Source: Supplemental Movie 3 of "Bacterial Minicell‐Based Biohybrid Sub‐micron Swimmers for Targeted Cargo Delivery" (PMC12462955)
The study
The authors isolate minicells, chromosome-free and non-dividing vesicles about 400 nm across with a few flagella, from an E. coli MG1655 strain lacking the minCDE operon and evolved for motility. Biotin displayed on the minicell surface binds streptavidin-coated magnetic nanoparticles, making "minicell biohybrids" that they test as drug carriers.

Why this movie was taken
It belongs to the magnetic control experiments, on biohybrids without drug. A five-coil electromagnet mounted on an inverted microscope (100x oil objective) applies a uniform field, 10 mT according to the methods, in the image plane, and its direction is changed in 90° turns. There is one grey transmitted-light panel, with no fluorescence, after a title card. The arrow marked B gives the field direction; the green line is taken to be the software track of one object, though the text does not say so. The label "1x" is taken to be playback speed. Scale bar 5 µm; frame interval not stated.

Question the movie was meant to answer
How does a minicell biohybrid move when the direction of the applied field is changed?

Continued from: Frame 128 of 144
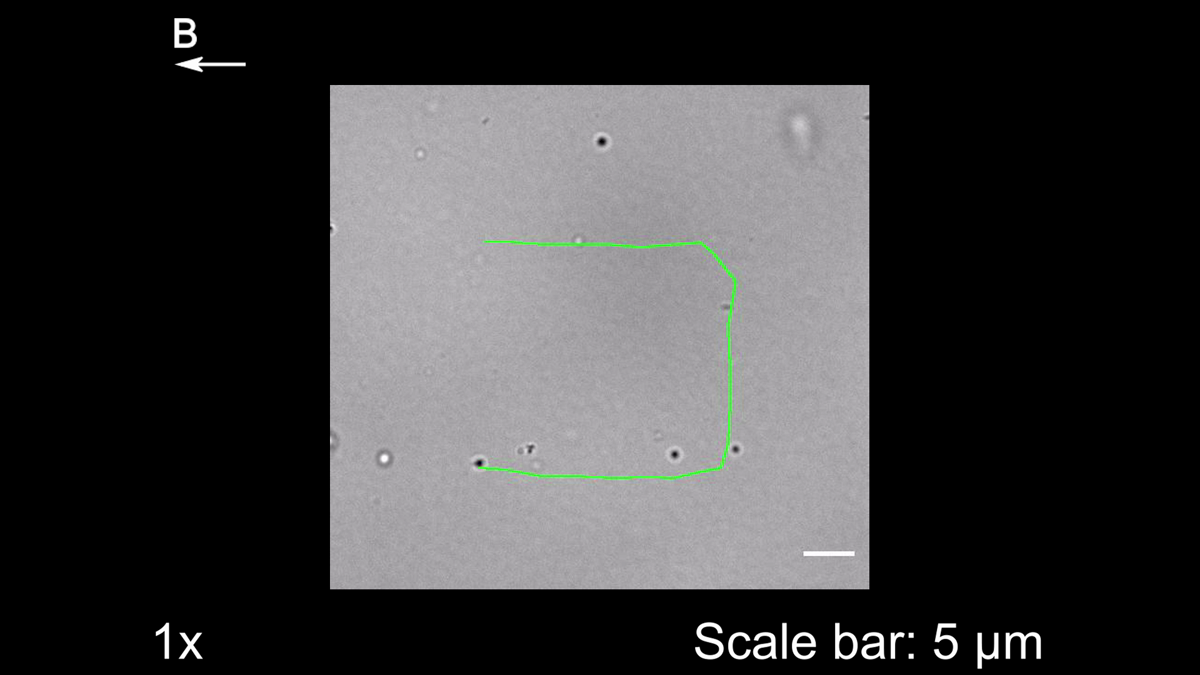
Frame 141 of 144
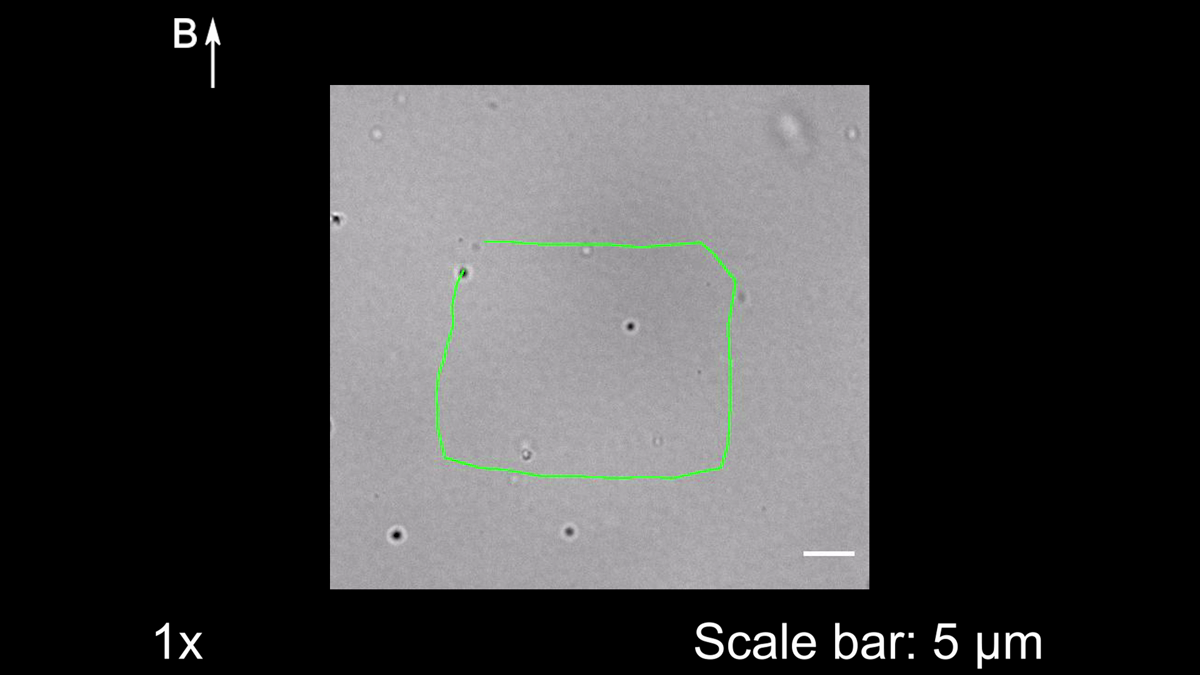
The biohybrid takes its eighth turn and nearly closes a second square, so thrust and magnetic steering both persist to this point. It runs about 3 µm more along the old direction, the field having rotated somewhere within that leg, then turns sharply and travels about 18 µm along the new field at roughly 1.3 to 2 µm per frame. Its heading strays by about 15° to either side, as expected if magnetic torque limits Brownian rotation without freezing it; a moment mounted off the swimming axis could contribute.

Neighbours again show unequal coupling. One runs about 13 µm, roughly 20° off the field; another continues about 6 µm across it before bending with it and leaving view. A third moves about 7 µm against it while changing depth, and a fourth covers about 18 µm, partly against and then straight across. No single flow or pull in the imaging plane readily explains these paths, though flagella remain unseen. The lobed body stays put, still consistent with an aggregate.

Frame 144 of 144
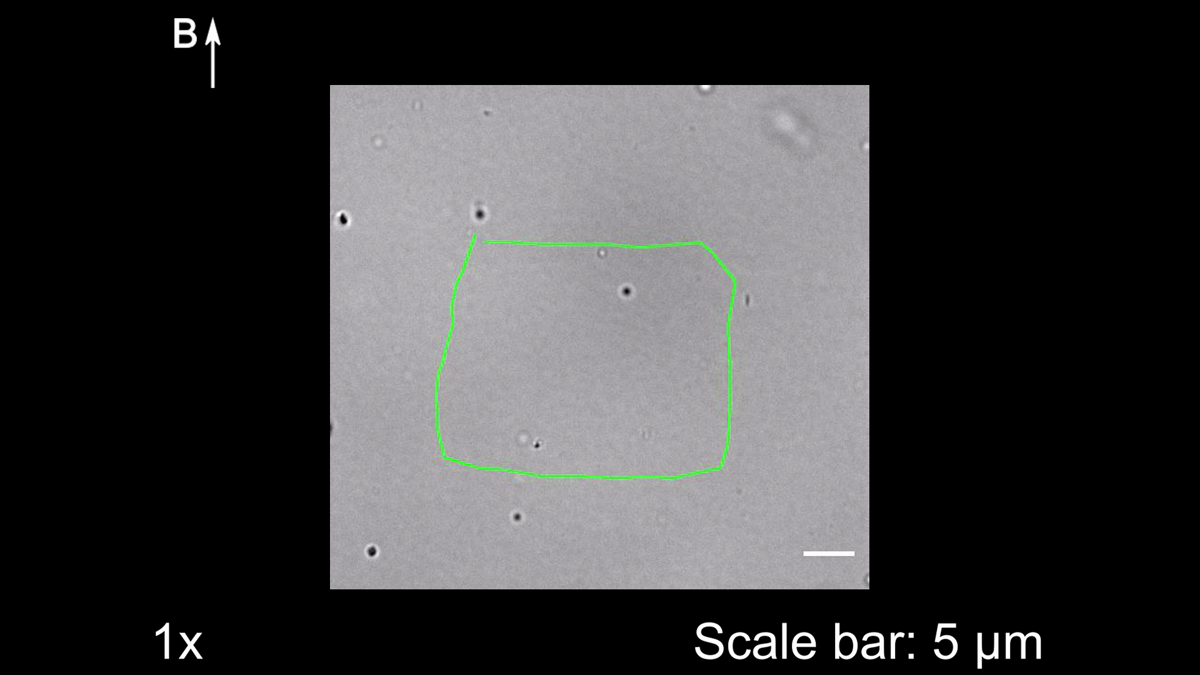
The biohybrid keeps swimming with its steering intact and closes the second square. It covers about 6 µm in three frames, passes within about 1 µm of where this track began and continues beyond it. The field does not turn again, so the heading, still some 15° off it, reflects imperfect alignment: Brownian wobble or an off-axis moment are both plausible.

Nearby bodies move differently under the same field: one advances about 3.5 µm along it, another about 5 µm mostly across it, and a third about 3 µm across and partly against it. Unequal magnetic loading with independent propulsion still explains this best. The body I called a tumbling aggregate now appears as a dark spot with a pale one about 1.5 µm away. A separate pale body at another depth has lain beside it before, while the dark one showed its own lobes, so a small aggregate remains likely.

The movie thus supports repeated steering of one presumed minicell through both squares, since it can be followed step by step between the two drawn tracks. Flagellar thrust and bound nanoparticles remain inferred; neither is resolved.

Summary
A minicell biohybrid appears to divide its labour: flagella presumably push, while a uniform field turns the moment of its bound nanoparticles, setting the heading without pulling the body. Frame interval is unstated, so times are frame numbers and no true speed follows.

After the title card, one body follows the field through three turns (changes at frames 32, 47 and 62), nearly closing a square of roughly 20 µm sides. The drawn track stops at frame 76, but the recording continues: the same body can be followed frame by frame, in steps of at most about 2.5 µm with no other dark body within 3.5 µm, through the turns of frames 75 and 88. A second drawn track picks it up at about frame 90 and follows the turns of frames 100, 112 and 130, closing a second square by frame 144. The count is therefore eight turns by one swimmer, six of them within the drawn tracks.

It keeps moving through corners and along nearly straight sides, mostly at 1.5 to 2 µm per frame, even while out of focus (frames 95–101). Neighbours move with, across or against the field, and some turn back while it is constant, arguing against one shared flow or pull.

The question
After each 90° field change the biohybrid ends up heading with the new field, mostly within about 15°. The response ranges from nearly one step (frames 62 and 130) to about three or four frames (frames 32, 75 and 100), with up to about 4 µm carried along the old heading.

The movie answers clearly how this selected body responds. It answers only partly for minicell biohybrids in general: neighbours respond unequally, flagella and particles are unresolved, and minicell identity is assumed. All turns go the same way round, with no field-off period or non-motile control. The authors' companion movie helps: without a field, biohybrids swim in various directions at roughly 1 to 1.4 µm per frame, so motion does not need the field. Under a fixed 26 mT field, two tracked bodies run with it and one against it. In whole-cell E. coli biohybrids driven round a square at 10 mT, swimming speed was comparable with and without the field (PMC9286503), as expected if the field supplies torque rather than thrust.

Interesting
1. The steered body makes runs near 20 µm without an evident tumble, yet two neighbours turn sharply back under a constant field (near frame 41; near frames 84, 97 and 118). Motor reversal without bundle break-up is a guess: in a related ∆min strain only about 11% of flagellated minicells had more than one flagellum (PMC12203475), and an E. coli K-12 strain whose flagella keep their shape on motor switching swims forward and backward (PMC7522084). Confidence is high for the turn-backs, low for the cause. Test: fast imaging of labelled flagella, field on and off, with a smooth-swimming cheY mutant.

2. Neighbours couple unequally to the field; one keeps opposing or crossing it from frame 88 on. Particle number, moment orientation, absent particles or backward swimming could explain this, so a heading against the field does not by itself show a reversed moment. Confidence is high for the spread, low for the cause. Test: fluorescent nanoparticles or electron microscopy matched to tracks, plus de-energised controls.

3. The tracked body looks about 1 µm wide, larger than a 400 nm minicell. Blur and particles may suffice, but a small chromosome-containing cell or aggregate is possible. Confidence is low. Test: DNA and membrane stains on the steered body, with correlative electron microscopy.

